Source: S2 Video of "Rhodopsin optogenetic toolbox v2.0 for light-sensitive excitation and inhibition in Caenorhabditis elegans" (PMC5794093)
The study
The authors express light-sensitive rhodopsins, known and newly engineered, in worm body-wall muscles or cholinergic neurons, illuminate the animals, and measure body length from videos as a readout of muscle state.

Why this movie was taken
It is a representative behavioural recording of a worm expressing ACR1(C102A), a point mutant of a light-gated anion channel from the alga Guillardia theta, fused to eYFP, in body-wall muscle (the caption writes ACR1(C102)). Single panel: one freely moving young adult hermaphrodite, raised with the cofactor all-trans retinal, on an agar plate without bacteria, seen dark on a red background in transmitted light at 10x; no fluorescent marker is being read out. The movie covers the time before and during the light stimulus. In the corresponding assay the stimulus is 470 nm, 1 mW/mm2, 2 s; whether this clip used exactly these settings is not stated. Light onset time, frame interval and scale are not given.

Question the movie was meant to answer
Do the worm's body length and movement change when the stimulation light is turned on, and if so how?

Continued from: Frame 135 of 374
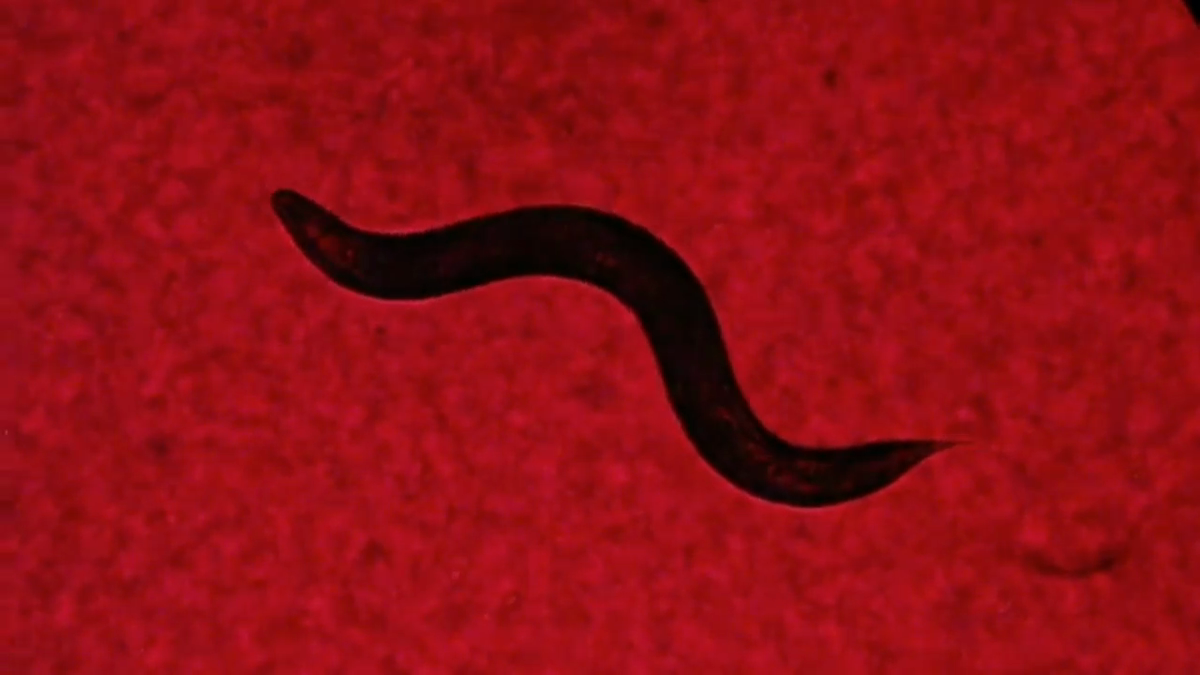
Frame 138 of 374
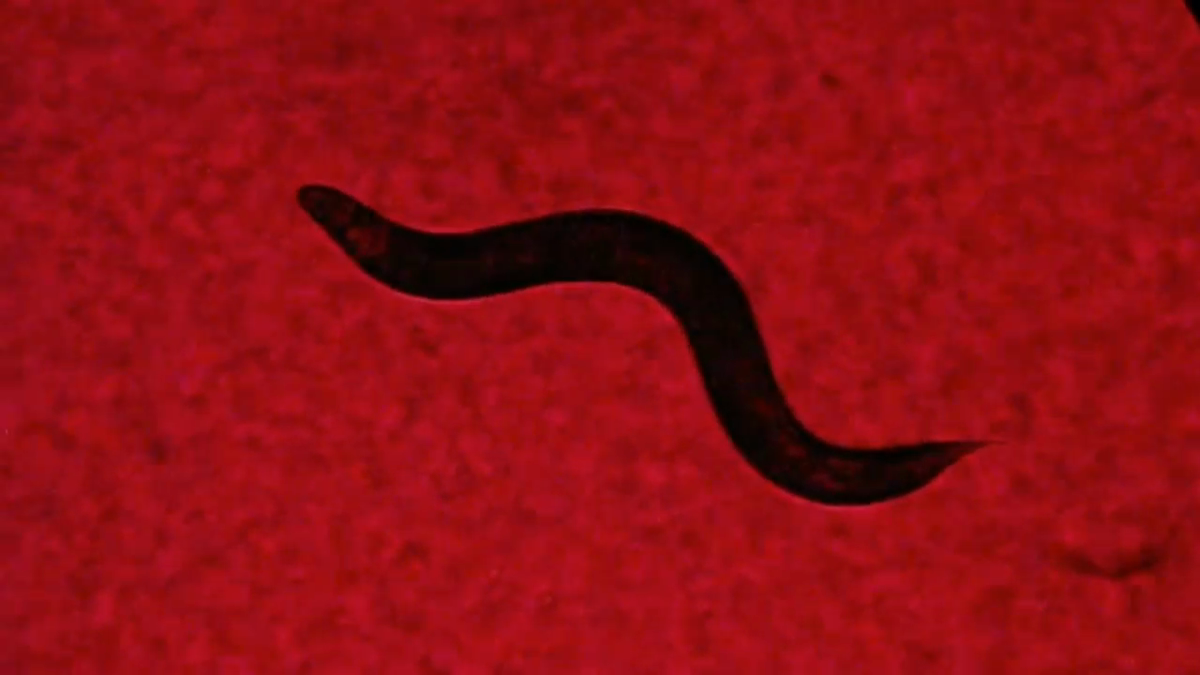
The worm is still creeping forward under motor control, and ACR1 shows no clear silencing effect yet. The stage has moved again: the groove and agar texture shift with the body, so most of the apparent backward displacement is not locomotion. Relative to the groove, the nose advances a little and the tail slightly less, while the mid-body and rear bends stay nearly in place. This fits slow sliding through fixed bends rather than the slip seen in the last interval.

At the head, the nose tip stops deepening its curl and points slightly more forward, as the neck bend moves a little tailward. Excitation may be starting to shift to muscle on the other side of the nose, although reduced tone on the contracted side could look similar.

The nose-to-tail distance rises by only about 1 to 2%, which this small head straightening or the blurred tail tip could explain. The trunk keeps its deep bends, so general relaxation is not evident, but the interval is too short to exclude its first stage.

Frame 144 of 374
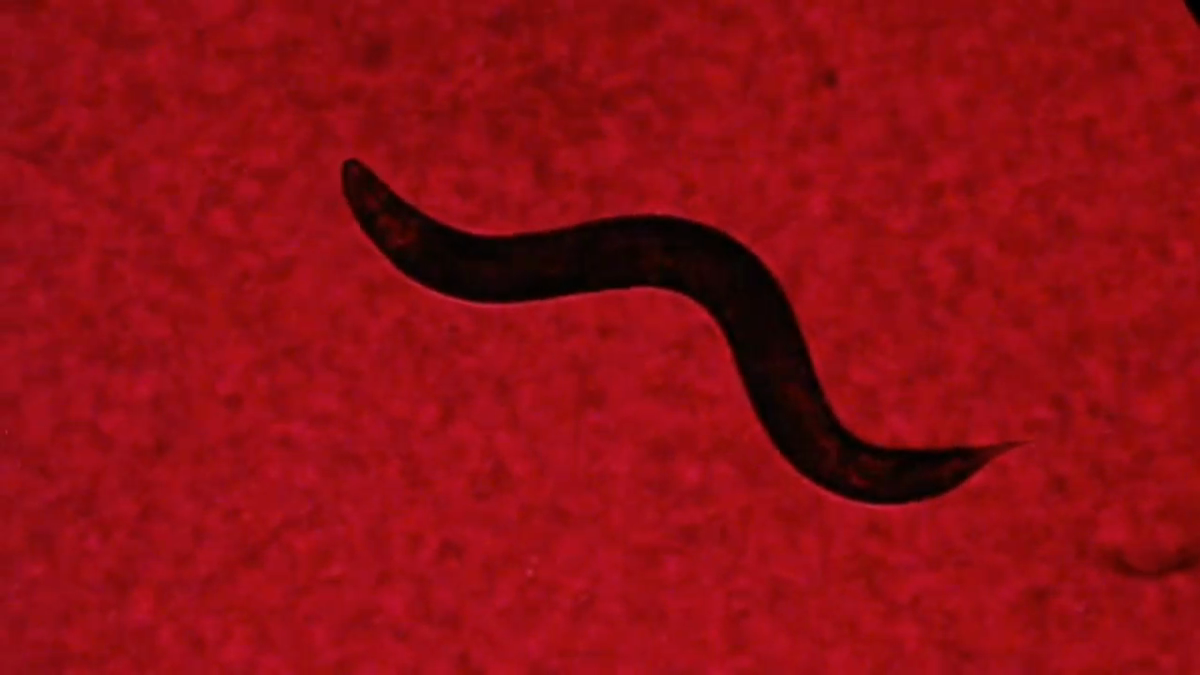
The worm resumes bending its head toward the inside of the neck bend, so its head muscles are still generating one-sided contraction and ACR1 shows no silencing effect there. The nose turns inward slightly at first and then faster over the second half of the interval, tightening the curl. Calcium-driven contraction of the inner-side muscle, with GABAergic relaxation opposite, is the probable cause. Passive loss of tone would be expected to open this curl instead. The straightening in my last note was therefore a brief hesitation, or too small to interpret, and not the start of a return swing.

The groove and agar move with the body, so stage motion explains most of its displacement. Relative to the groove, the tail gains little if any ground and the trunk bends stay nearly in place, with perhaps slight rearward slip. The nose-to-tail distance falls by about 1%, as the tighter curl would produce, and the deep bends persist, so there is no sign of relaxation or lengthening.

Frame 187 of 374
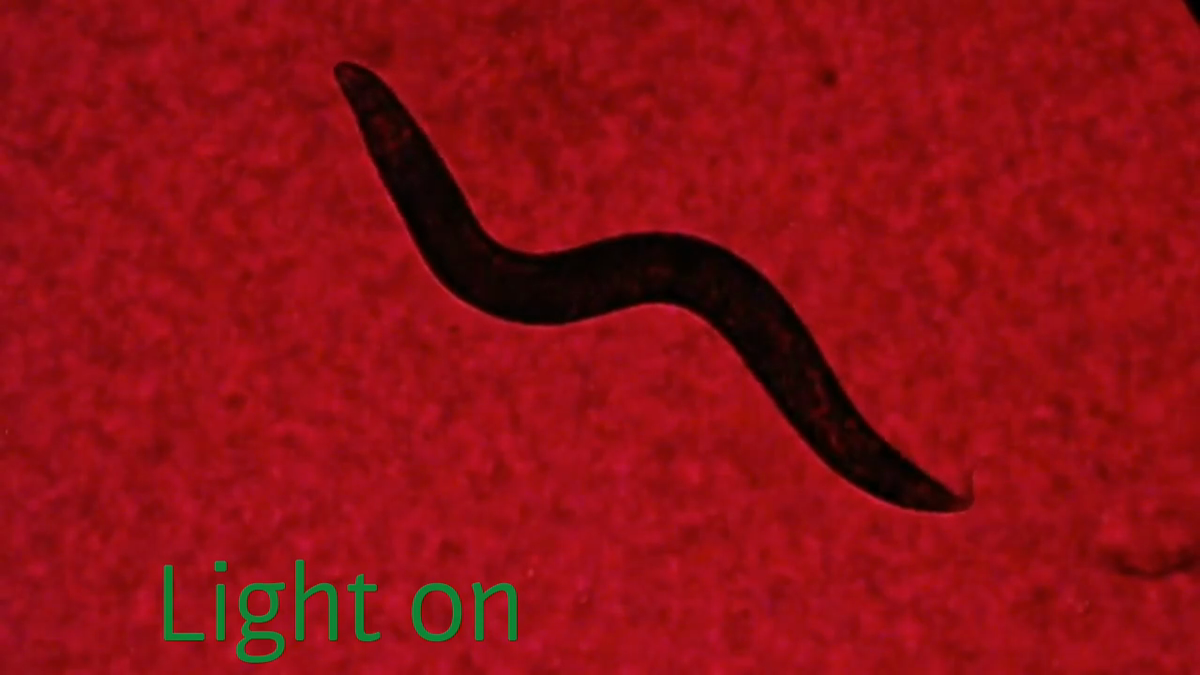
The stimulation light comes on and the worm's body lengthens at once, as expected if ACR1(C102A) lets its muscles lose resting tone. Before this, the worm still crawls: the nose curls inward to a tight peak while the tail slides forward by about 5% of a body length. The light label appears at frame 169. Length along the body, steady until then, rises from within a frame or two of it to about 3 to 4% above its previous level by the end, beyond any earlier value. The mid-body narrows by about 1.5%, as a body of fixed volume should when it stretches.

Chloride conductance through ACR1(C102A) probably holds the muscle membrane near rest, so calcium entry falls and both sides slacken against the internal pressure. The tail stops advancing at about the same moment and the rear bend opens, while the mid-body bend stays deep, probably held by the agar.

The head also uncurls until the anterior body is almost straight, starting two or three frames before the label. It may be a return swing already under way, or the label may lag the light slightly. Nose-to-tail distance rises by about 17% from the tightest curl, mostly through this straightening, but length measured along the body removes that contribution.

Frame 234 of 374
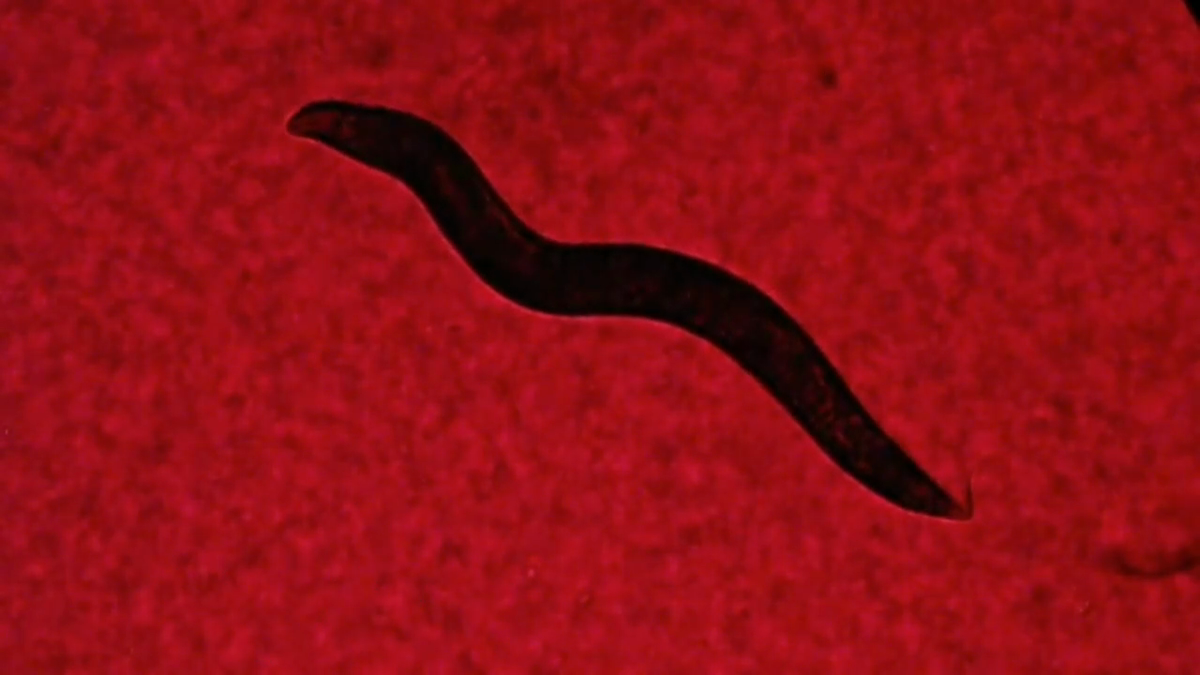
The worm gives back most of its light-induced lengthening while the light is still on, yet it loses propulsion and its trunk bends flatten. Length along the body falls steadily from about 4% above the pre-light level to about 1% as the label goes off after frame 228, while the mid-body stays slightly narrower than before. Shrinking ACR1(C102A) current, chloride entering the muscle, or contraction returning despite the channel could all cause this; the movie cannot separate them. In other work, worms silenced with the Arch pump in body-wall muscle stayed about 5% longer throughout a minute of light [PMC5760098].

Trunk curvature drops by about a quarter with the agar still and the tail almost in place. Chloride conductance damping trunk contraction would do this, but a weakened wave would look similar.

The head swings past straight into a new bend on the opposite side, so the earlier uncurling was at least partly an active return swing. The swing nearly stalls midway, with the nose tip slightly counter-bent, then resumes before the label disappears, so cholinergic drive probably still excites some head muscle. Nose-to-tail distance rises by about 3% and then falls back to about 1%.

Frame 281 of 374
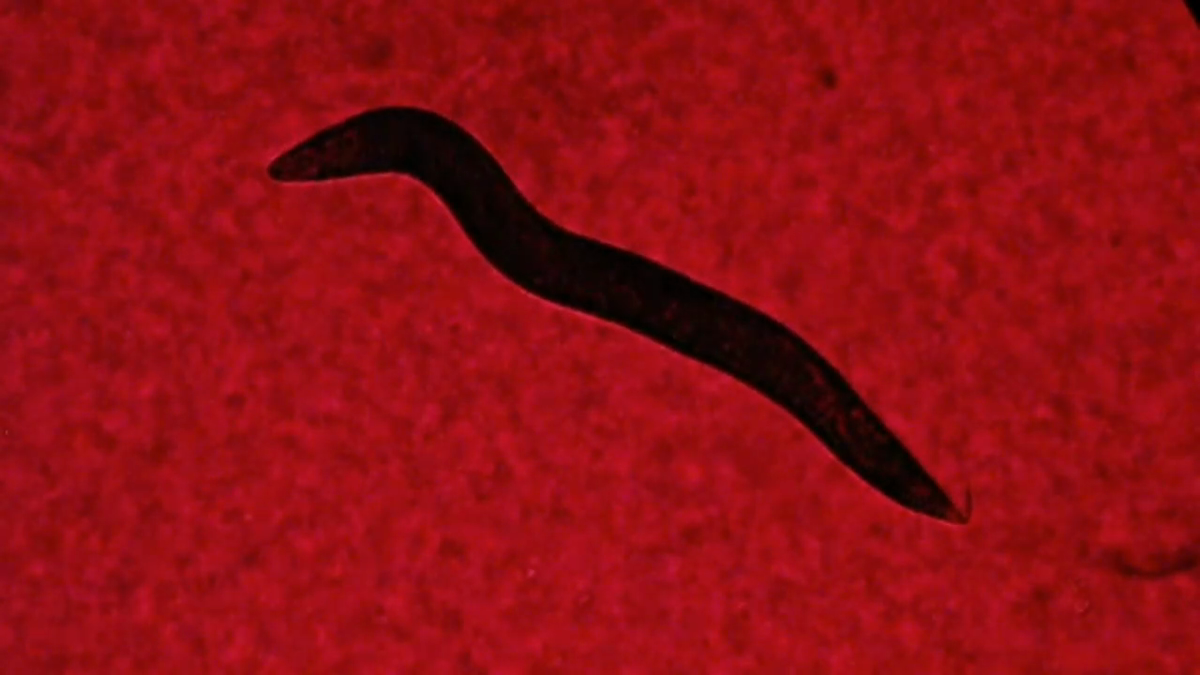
After the light, the worm makes a full head swing but no propulsion, so any recovery from ACR1(C102A) silencing is uneven along the body. The head barely moves at first, with the nose tip slightly counter-bent, then swings faster toward the side it was already bending to. The counter-bend disappears and the bend behind it deepens. Cholinergic excitation is probably contracting the inner-side head muscle again, because loss of tone alone would not increase this bend.

The trunk, in contrast, keeps straightening steadily and loses about 40% more of its curvature, leaving the mid-body nearly straight by the end, while the tail hardly advances over the stationary agar. GtACR1 C102A is a slow-cycling variant that silenced mammalian neurons for at least 10 s after a brief light stimulus [PMC9271052], so lingering chloride conductance could keep trunk calcium low. Elastic recoil, or bends of opposite sign cancelling as a weak wave passes, could also flatten it.

The nose-to-tail distance falls by roughly 1%, because the head bend offsets the straighter trunk. Length along the body stays between the pre-light level and about 2% above it, close to what can be resolved. The lasting effect is therefore impaired bending and thrust, since most of the elongation is already gone.

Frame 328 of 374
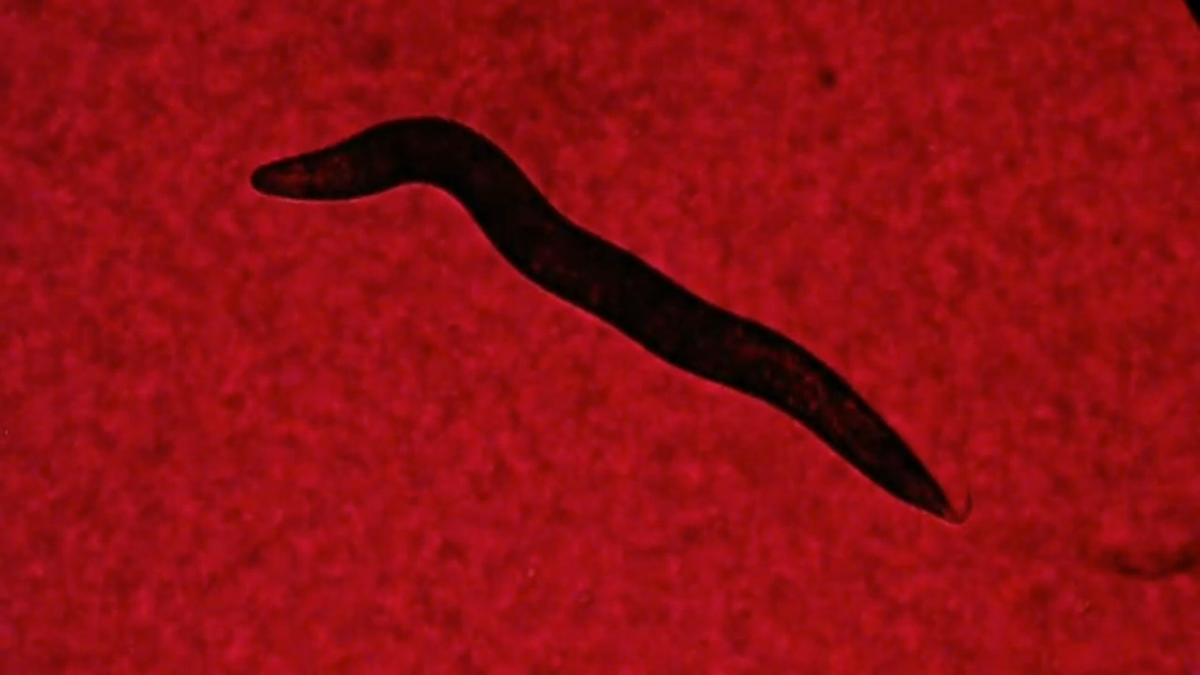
The worm regains alternating head bends after the light, but its trunk still produces little thrust, so recovery remains uneven along the body. The nose first curls slowly further inward, then swings faster the other way until its tip is slightly counter-bent, and finally dips back a little. Excitation has probably switched between opposite head muscles, because passive relaxation would not readily produce this reversal.

The neck bend keeps most of its depth and moves tailward over the still agar, while the mid-body carries only shallow curves and the tail end straightens slightly. This suggests that a weak wave is entering the trunk, strengthening that explanation for the earlier flattening, though lingering chloride conductance could be limiting its amplitude. The tail barely advances, so much of the neck bend's movement is slip.

The nose-to-tail distance ends roughly 1% longer, within what head posture could cause. Length along the body ends about 2% above the pre-light level and the mid-body is still slightly narrower, so some muscle tone may remain lost. Slow channel closing could explain both this and the weak bending, but this movie cannot measure it.

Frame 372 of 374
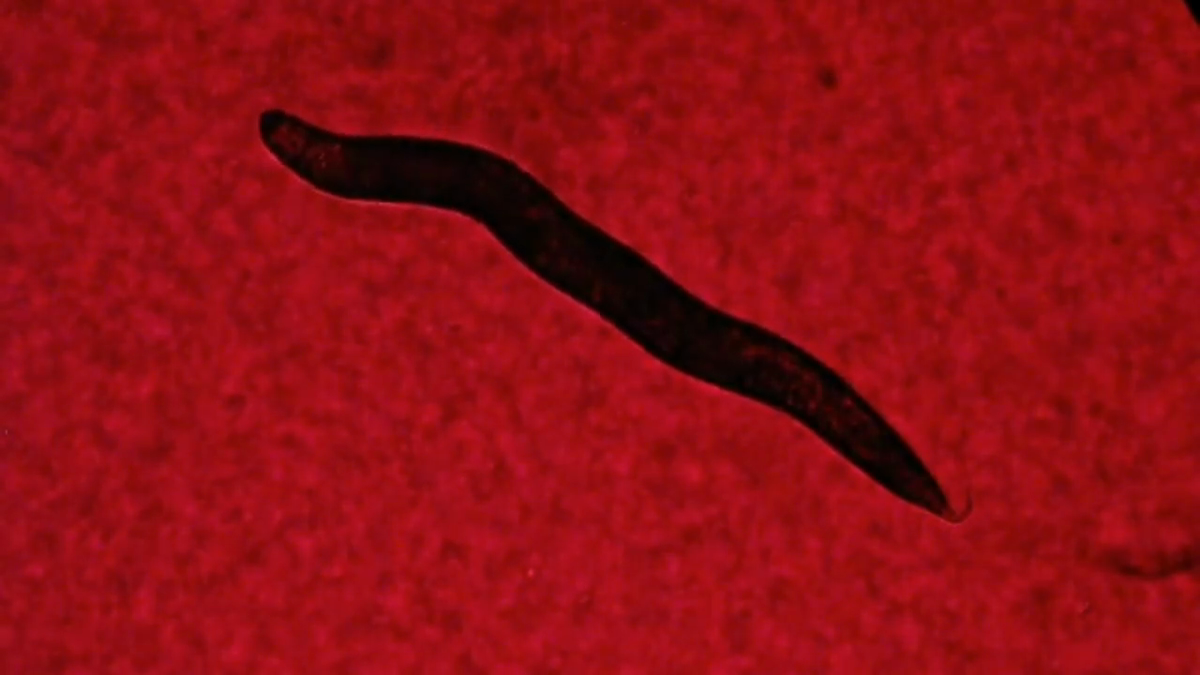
By the end of this interval the worm's head muscles alternate again, but its trunk has not resumed propulsion. After a brief hold, the nose flicks quickly to the side opposite the neck bend, and its curl deepens more slowly. The whole head then swings that way and the nose partly uncurls. Excitation of muscle on the new inner side is probably driving this, because passive relaxation would not create a fresh opposite curl.

The neck bend shifts slightly tailward and loses about 40% of its curvature, most clearly at the end, but the mid-body gains little curvature. The rear body and tail stay in place on the still agar. The wave that seemed to be entering the trunk therefore fades there. Lingering chloride conductance could damp it, though weak motor drive or a behavioural pause would look similar.

The nose-to-tail distance rises by about 3%, which the straighter neck can explain. Length along the body does the opposite, falling from about 2% to less than 1% above the pre-light level as the mid-body widens slightly. Resting tone has therefore probably returned almost fully, while trunk bending and thrust have not.

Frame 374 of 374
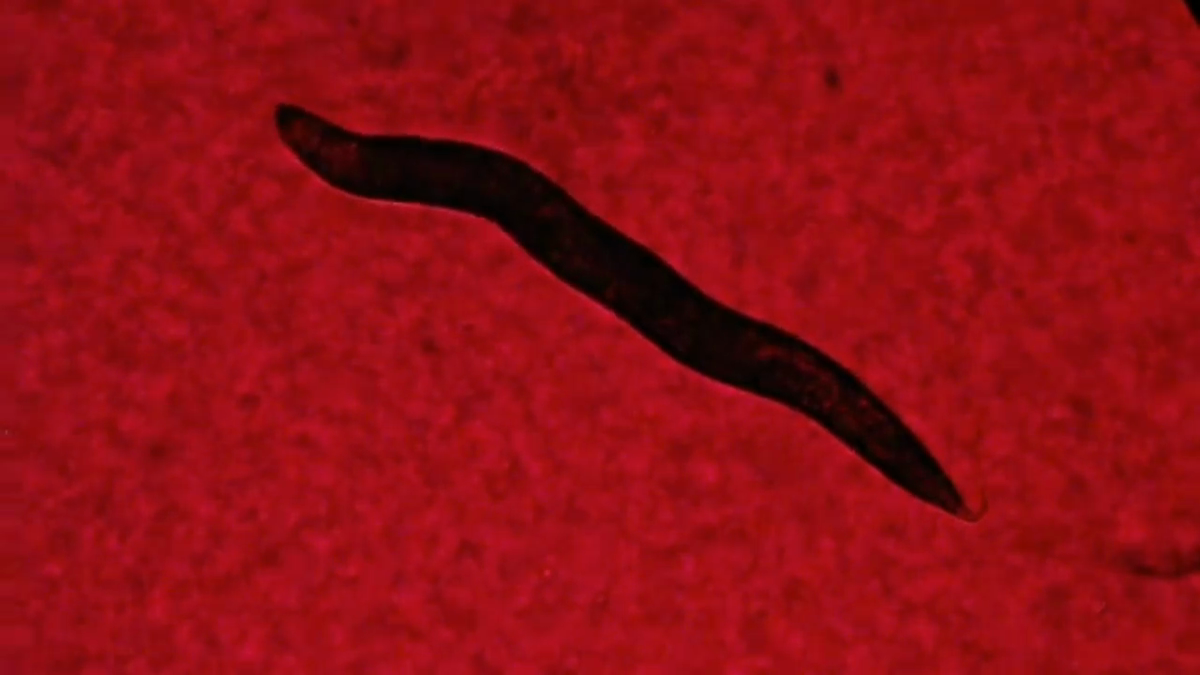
The worm's head is still moving as the movie ends, while its trunk stays without visible propulsion. The nose edges slightly further toward the side of its latest swing, over both halves of this very short interval, as the neck bend continues to flatten. The nose curl keeps its depth without tightening, so one-sided contraction of head muscle is probably being held there rather than increased.

The groove and small agar marks move with the body, so stage motion explains nearly all its displacement. Relative to them, the tail does not measurably advance and the shallow trunk bends keep their shape, so no new wave is seen entering the trunk.

The nose-to-tail distance changes by less than 1%, within measurement error, and length along the body is back close to its pre-light level. The recording therefore ends with body length nearly restored but crawling not recovered. Lingering chloride conductance through slow-closing ACR1(C102A) could explain that, but a behavioural pause cannot be excluded.

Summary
Worm body-wall muscles turn cholinergic excitation and GABAergic relaxation into alternating bends, working against a pressurised, elastic body. ACR1(C102A) should add a light-gated chloride conductance that limits muscle excitation.

Frame interval is unknown, so times are frame numbers. From 2 to about 166 the worm crawled forward with deep travelling bends and some slip, apart from brief pauses; the tail advanced by roughly a fifth of a body length per 100 frames. The light label is present from 169 to 228. At its onset the body lengthened within about 20 frames by 3 to 4% and narrowed by about 1.4%, and the tail stopped advancing. Most of this lengthening was lost before the label went off, while trunk curvature fell by about a quarter. The head meanwhile uncurled, starting just before the label, and swung to the opposite side.

Afterward the trunk straightened further (to 281) and stayed shallow, head bends alternated (281 to 372), and the tail advanced only about 1% of a body length per 100 frames. This fits partial muscle inhibition that outlasts the light, but weak motor drive or a pause could look similar for the late part. The worm was not fully paralysed, and crawling had not recovered by the end.

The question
Both change. Body length along the midline was steady just before the light, rose from its onset to about 3 to 4% above that level near 187, beyond any earlier value, and fell to about 1% above it by the end of the label. It lay between 0 and about 2.5% above afterward, close to the measurement limit, and under 1% at the end. Nose-to-tail distance rose much more, mostly through straightening. The same kind of tracing shows shortening in the companion movie of an excitatory channel in muscle, and lengthening at light onset with ACR1 in cholinergic neurons.

Movement also changes: crawling nearly stops and the trunk flattens, while the head keeps moving. One worm, without a no-retinal control here, cannot prove that ACR1(C102A) caused the change, but the timing, the narrowing and the direction fit muscle relaxation.

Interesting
1. The lengthening peaked early and faded while the light was still on (187 to 228). Channel current may decline, chloride may enter the muscle and weaken inhibition, or contraction may return by other means. I am confident of the fading, not of its cause. Record muscle current and chloride reversal during long light, and track midline length across many worms and light intensities.

2. Length was nearly back to normal by 372, but trunk bending and crawling were not. Resting tone may recover before coordinated contraction, or the worm may simply have paused. GtACR1 C102A is known as a slow-cycling variant that silences mammalian neurons for at least 10 s after a brief light stimulus [PMC9271052], so lingering conductance is plausible. Confidence in the persistence is high, in the mechanism low. Compare wild-type ACR1, C102A and no-retinal worms over longer recoveries, with muscle calcium imaging.

3. The head kept swinging while the trunk lost bending and thrust (187 to 374). Head muscle may receive stronger drive or carry less channel. I am fairly confident of the difference, but not its cause. Compare eYFP levels and calcium in head and trunk muscle, and illuminate each region separately.

